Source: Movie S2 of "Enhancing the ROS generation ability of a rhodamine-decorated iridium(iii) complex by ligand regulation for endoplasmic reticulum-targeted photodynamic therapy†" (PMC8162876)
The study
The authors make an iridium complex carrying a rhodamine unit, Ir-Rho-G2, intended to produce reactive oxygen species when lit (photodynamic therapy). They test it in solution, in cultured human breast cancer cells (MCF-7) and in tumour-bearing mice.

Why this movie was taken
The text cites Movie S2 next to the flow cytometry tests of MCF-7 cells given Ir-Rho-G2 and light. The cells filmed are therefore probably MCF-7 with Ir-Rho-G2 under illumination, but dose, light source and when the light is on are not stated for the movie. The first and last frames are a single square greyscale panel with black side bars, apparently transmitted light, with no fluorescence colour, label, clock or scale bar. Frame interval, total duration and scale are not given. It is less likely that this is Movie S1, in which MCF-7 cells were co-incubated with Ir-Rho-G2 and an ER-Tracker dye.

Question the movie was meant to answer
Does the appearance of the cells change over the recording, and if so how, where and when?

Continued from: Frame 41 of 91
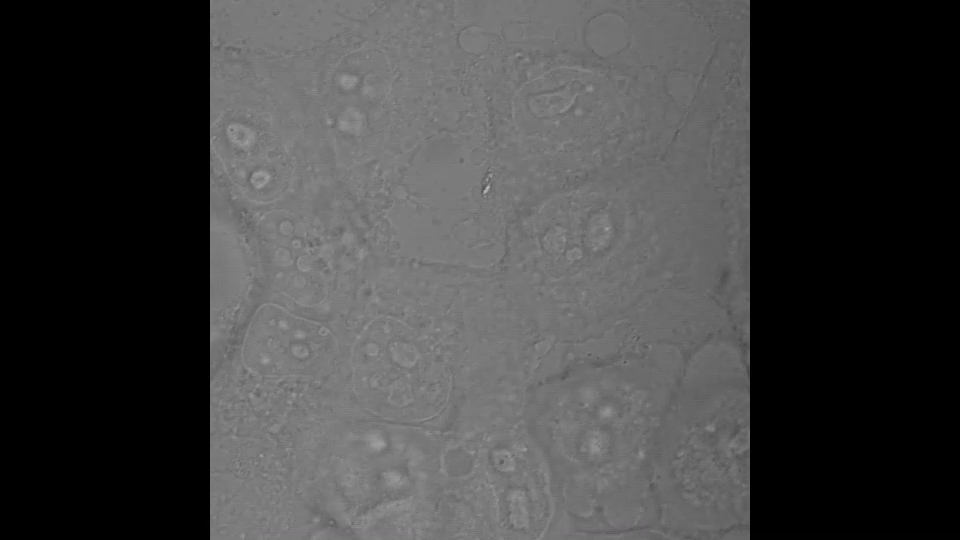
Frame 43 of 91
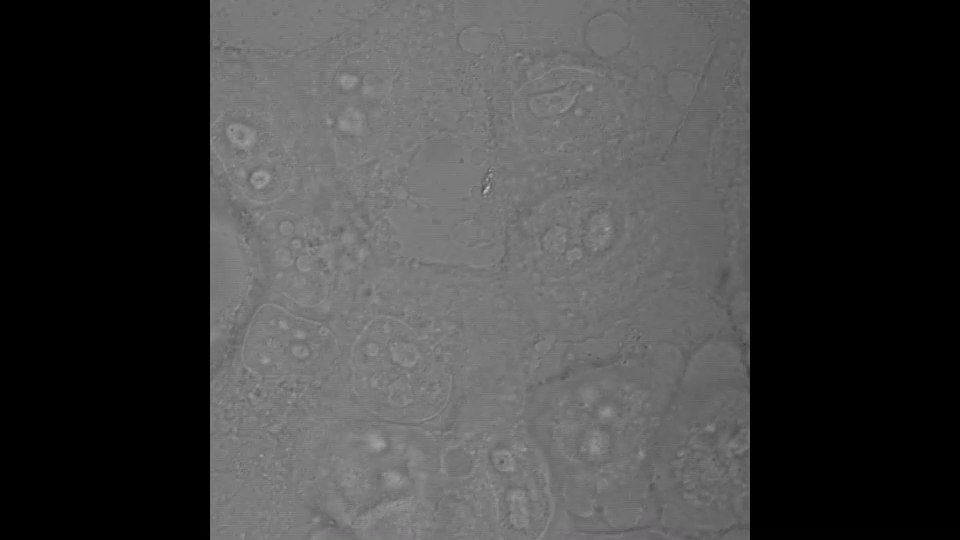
The cells show no real change over these frames, which repeat one recorded image. The unchanged blebs therefore do not show that water entry and membrane resistance are in balance, and the slightly clearer border bleb of the upper-right cell, like the two faint outlines near it, is no more than compression flicker. Nucleoli remain traceable, without chromatin condensation, and no rupture is visible; whether the shrinking blebs recover or disappear can only be judged in a new image.

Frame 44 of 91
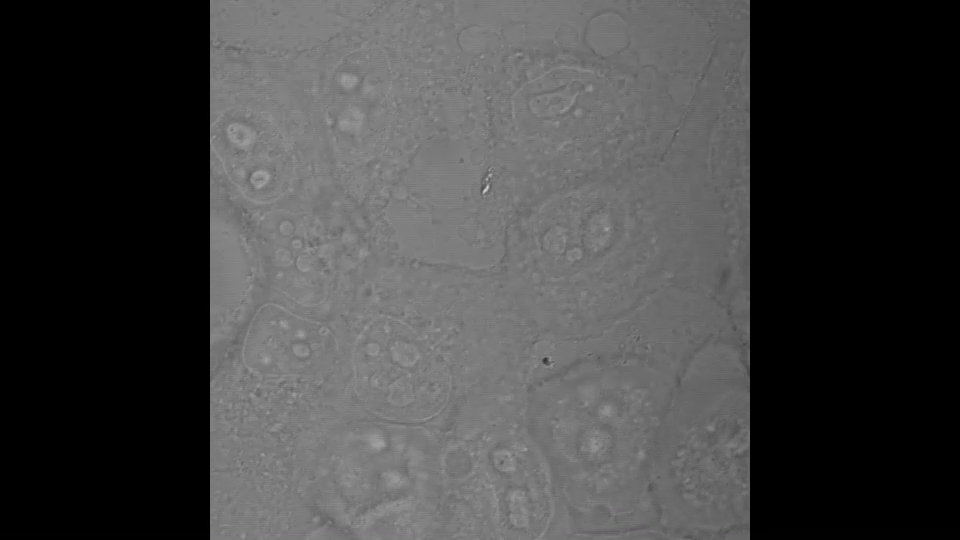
The cells complete the shrinkage of several blebs while their nuclei hold. The left of the paired domes above the lower-right cell, which had sunk over the previous images, is now almost level with the cell edge, and that cell's lower bleb gives way to an irregular notch. The right-hand dome lowers further but remains, and the free outline in the central gap has largely gone. The border bleb of the upper-right cell narrows slightly and fades, whereas the largest bleb there keeps its size.

Because nucleoli and the clearest nuclear envelopes stay equally sharp and neighbouring blebs persist, a focus shift alone explains this poorly. The stepwise decline fits retraction by a re-formed cortex, drainage back into the cell or slow leakage better than sudden bursting; cortex and leakage are unlabelled, so the cause stays open.

A compact, dense body now lies in the membrane web. It carries bright signal in the companion recording, so it is probably a dye-laden particle or debris rather than part of a bleb.

Neither nuclear swelling nor chromatin condensation is evident, and the cells remain spread: the margins change first, without clear whole-cell lysis.

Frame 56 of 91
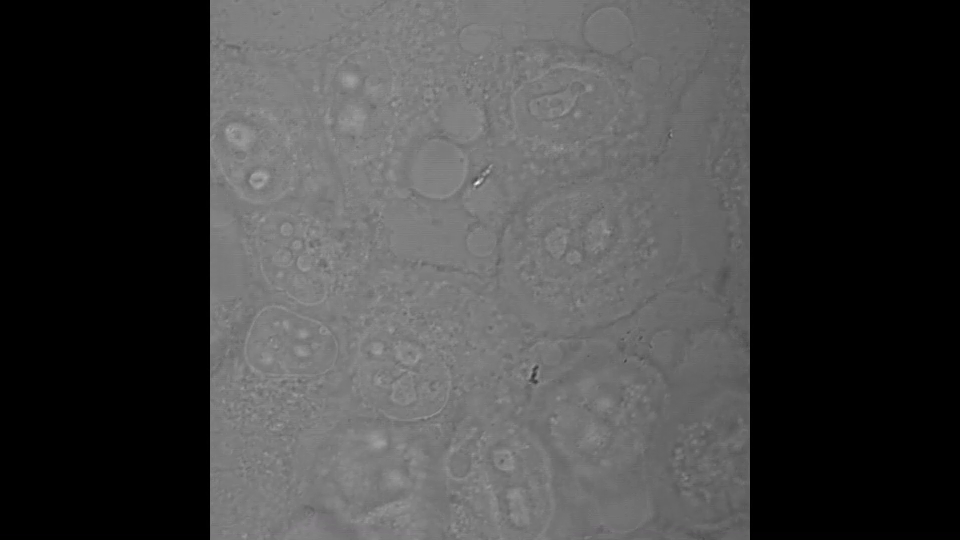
The cells resume blebbing strongly, so the loss of blebs was no lasting recovery. A smooth bulge first forms at the upper end of the central gap. Then a larger round bleb stands out in the gap with smaller ones nearby, and it widens further by the end. The left dome above the lower-right cell rises again to about its former height, and that cell's lower bleb re-forms, so the same weak stretches of edge can empty and refill. The border bleb of the upper-right cell does not return, while the largest bleb there grows by about a seventh in width. Smooth rounded bodies fill more of the space above the lower-right cell, where straight borders soften or disappear.

The blebs remain free of granules, which still fits water and soluble cytoplasm pushing membrane off a weakened cortex, probably through failing ion control. Granules stay around the nuclei, as if an organelle-holding network persists.

The square-sided lower-left nucleus looks rounder without clear enlargement; slight swelling or focus could explain that. Nucleoli persist without chromatin condensation. The dense body lengthens and turns, as loose debris would.

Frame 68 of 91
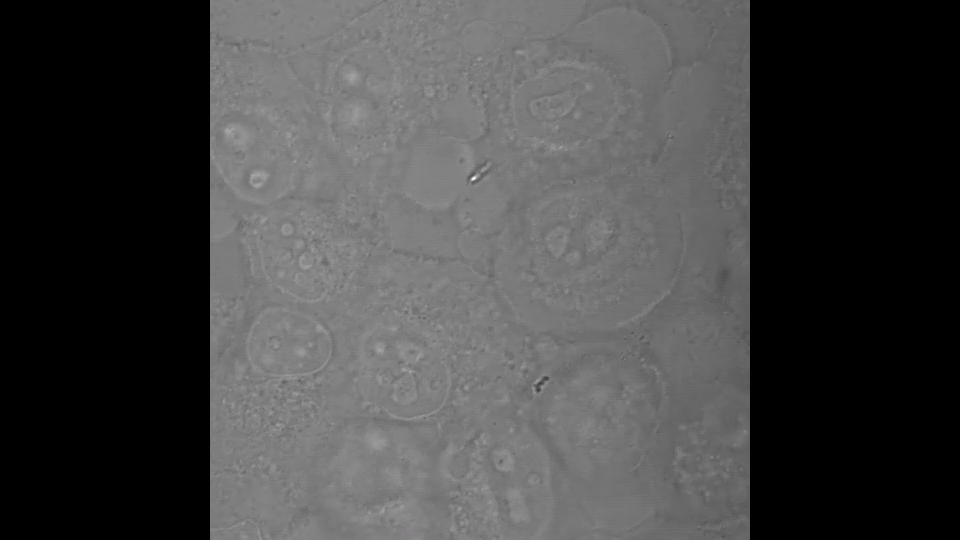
The cells' blebs now grow large enough to join, so weakly anchored membrane is probably peeling away over longer stretches. On the upper-right cell, the smaller bleb enlarges until it touches the larger one, then a single broad dome replaces both. Their necks have probably merged as the cortical attachments between them gave way. The large bleb in the central gap widens and loses its circular outline, pressing into the gap's remaining space.

The cell below the upper-right one develops a smooth, bowed margin with a clear zone around its granules, which suggests that fluid is lifting much of its edge. Its border with the lower-right cell becomes less distinct, and the two rounded bodies above that cell lose their separate rims early in the interval, leaving one broad, smooth area. They have probably merged or come to overlap; focus could also hide the rim between them.

The square-sided lower-left nucleus becomes rounder and about a tenth narrower, weakening my suggestion of nuclear swelling. Lost cytoskeletal tension could explain this, as could early shrinkage. Its nucleoli dim but clear chromatin condensation is absent, and no cell visibly lyses.

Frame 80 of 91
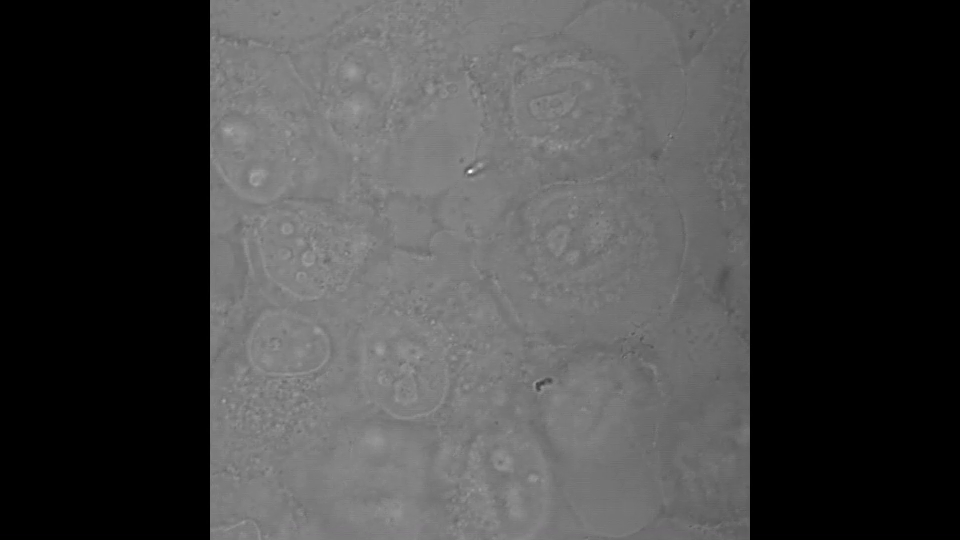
The cells keep swelling through their margins, and separate blebs give way to broad, shared sheets of lifted membrane. The upper bleb at the central gap and the large one below it lose the boundary between them midway and become one smooth territory. The bleb on the gap's right side spreads a little further in, and at the foot of the gap a small bleb gives way to a wider, smooth lobe along the lower cell, so the remaining gap narrows. The upper-right dome also spreads down its cell's flank, and the granule-free bulge under the blurred lower-right cell enlarges.

Further loss of cortical attachment, with water still entering, probably explains this. Fusion of membranes between cells is not shown; the blebs may only overlap. Their rims also fade, perhaps as the contents become more dilute or leak, or from focus.

The square-sided lower-left nucleus stays about the same size, so its narrowing is not progressing. Most traceable nucleoli persist without clear chromatin condensation, which still favours swelling injury over classical apoptosis; no rupture is visible.

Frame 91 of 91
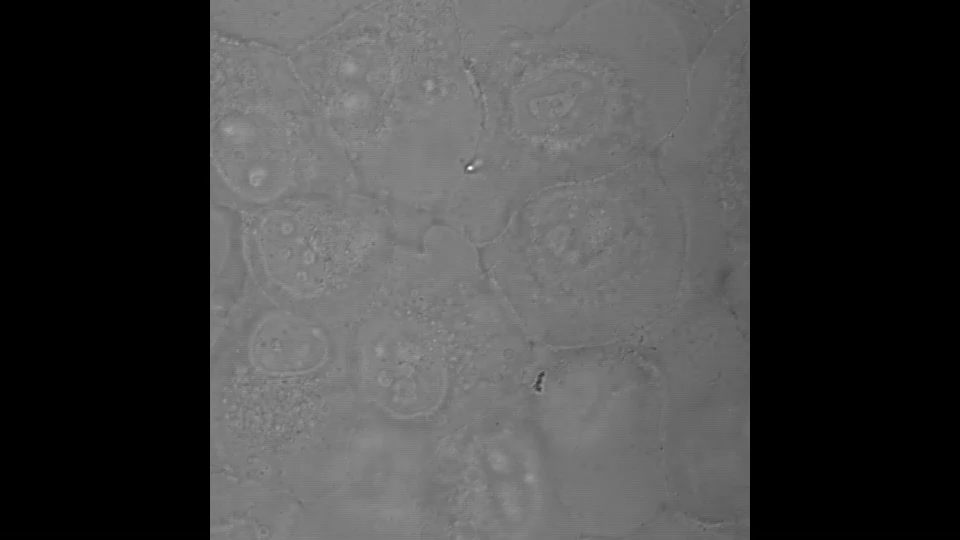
The cells keep lifting membrane into the last free space between them, though more slowly than before, and no visible rupture ends the movie. At the foot of the central gap, the lobe along the lower cell grows a little taller and wider, pressed against the bleb on the gap's right side, and only a small pocket of gap remains. Water entry under weakly anchored membrane still explains this best. The large upper-right dome hardly grows, so its pressure and membrane tension may be near balance.

Over the interval some cell borders sharpen while nuclear envelopes and nucleoli soften, which suggests another, gradual focus shift. The bulge under the blurred lower-right cell loses sight of its lower rim because the enlarging bulge reaches the edge of the imaged field; this is no sign of leakage. The clear border above that cell means I read too much into its softening at frames 56 and 68.

Traceable nuclei show no clear swelling or chromatin condensation. Overall, progressive, uneven blebbing favours swelling injury, and in the companion recording it follows entry of the presumed drug, but death and its oxidative cause remain unproven without viability or ROS markers.

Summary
These cells, probably MCF-7, rely on ion pumps to control volume and on an actin cortex to hold their membrane. The file holds each recorded image for about three frames, so it contains about 31 separate images. Early on the cells were spread and attached, without blebs (frames 1 to 16). Nuclear detail vanished at frame 17 and returned from frames 20 to 23, mostly through focus shifts. Small marginal bodies stood out at frame 23, and clear blebbing followed by frame 26. Blebs enlarged and multiplied to about frame 35. Several then shrank step by step and had emptied by frame 44, while the largest upper-right bleb held; some re-formed at the same places by frame 53. Blebs then merged or overlapped into broad domes (frames 62 to 80), which had largely filled the central gap by frame 91.

Water entry under weakly anchored membrane best explains the smooth, granule-free blebs. Oxidative stress is known to lead to this by disrupting the cytoskeleton while pressure expands the cell (PMC3513597). The shrinking and refilling at frames 35 to 53 shows that some blebs were reversible. No whole-cell rupture, general detachment or clear chromatin condensation appeared.

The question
Yes, the cells' appearance changes. Their margins change most: free edges and gaps between cells gain smooth blebs, suspected at frame 23, clear by frame 26 at the lower-right cells and widespread by frame 35. Later blebs broaden and join (frames 56 to 91), especially at the central gap and the upper-right cell. Nuclei change far less, and cells stay spread.

The companion recording shows the same field at the same moments, so this movie is probably the transmitted-light view of that experiment. There a second dye, presumably Ir-Rho-G2, first appears at frame 17 and surrounds the nuclei by frame 20, one image before the first suspected blebs. The preceding images, with ER dye and excitation but no drug-like signal, show no blebs. This order supports the drug as trigger. It does not separate light-driven from dark toxicity or from the act of adding it, and neither recording reports ROS or viability. The frame interval is unknown, and focus shifts blur the exact onset.

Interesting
First, cytoplasm separates into granule-rich zones near nuclei and clear margins, distinctly around the upper-right nucleus at frame 91. In the companion recording the drug-like signal stays in the granular zone and the blebs are nearly free of it. A cytoskeletal network may hold organelles back while fluid lifts the membrane. The separation is fairly certain, its cause is not. Label actin, keratin, microtubules and mitochondria, and test whether raised osmolarity or a dextran osmoprotectant limits it.

Second, the square-sided nucleus at lower left becomes rounder and about a tenth narrower by frame 68. Lost cytoskeletal pull or early shrinkage could explain this. I am moderately sure of the rounding, less of the narrowing, because focus varies. Confocal stacks with labelled lamin and actin would measure volume and tension-bearing links.

Third, neighbouring cells bleb at different times, and some blebs empty and refill. At frame 17 the drug-like signal is stronger in the lower cells, and two of these, at lower right, bleb first; yet by frame 20 all cells are loaded, so uptake alone may not set the order. Antioxidant capacity, cortical strength or cortical repair may also differ. The uneven onset and the refilling are fairly secure, their causes speculative. The ER dye meanwhile loses almost all its signal between frames 17 and 29, through quenching, displacement, bleaching or ER damage. Image drug, ROS, membrane and actin together at known intervals, with light-only and drug-only controls.

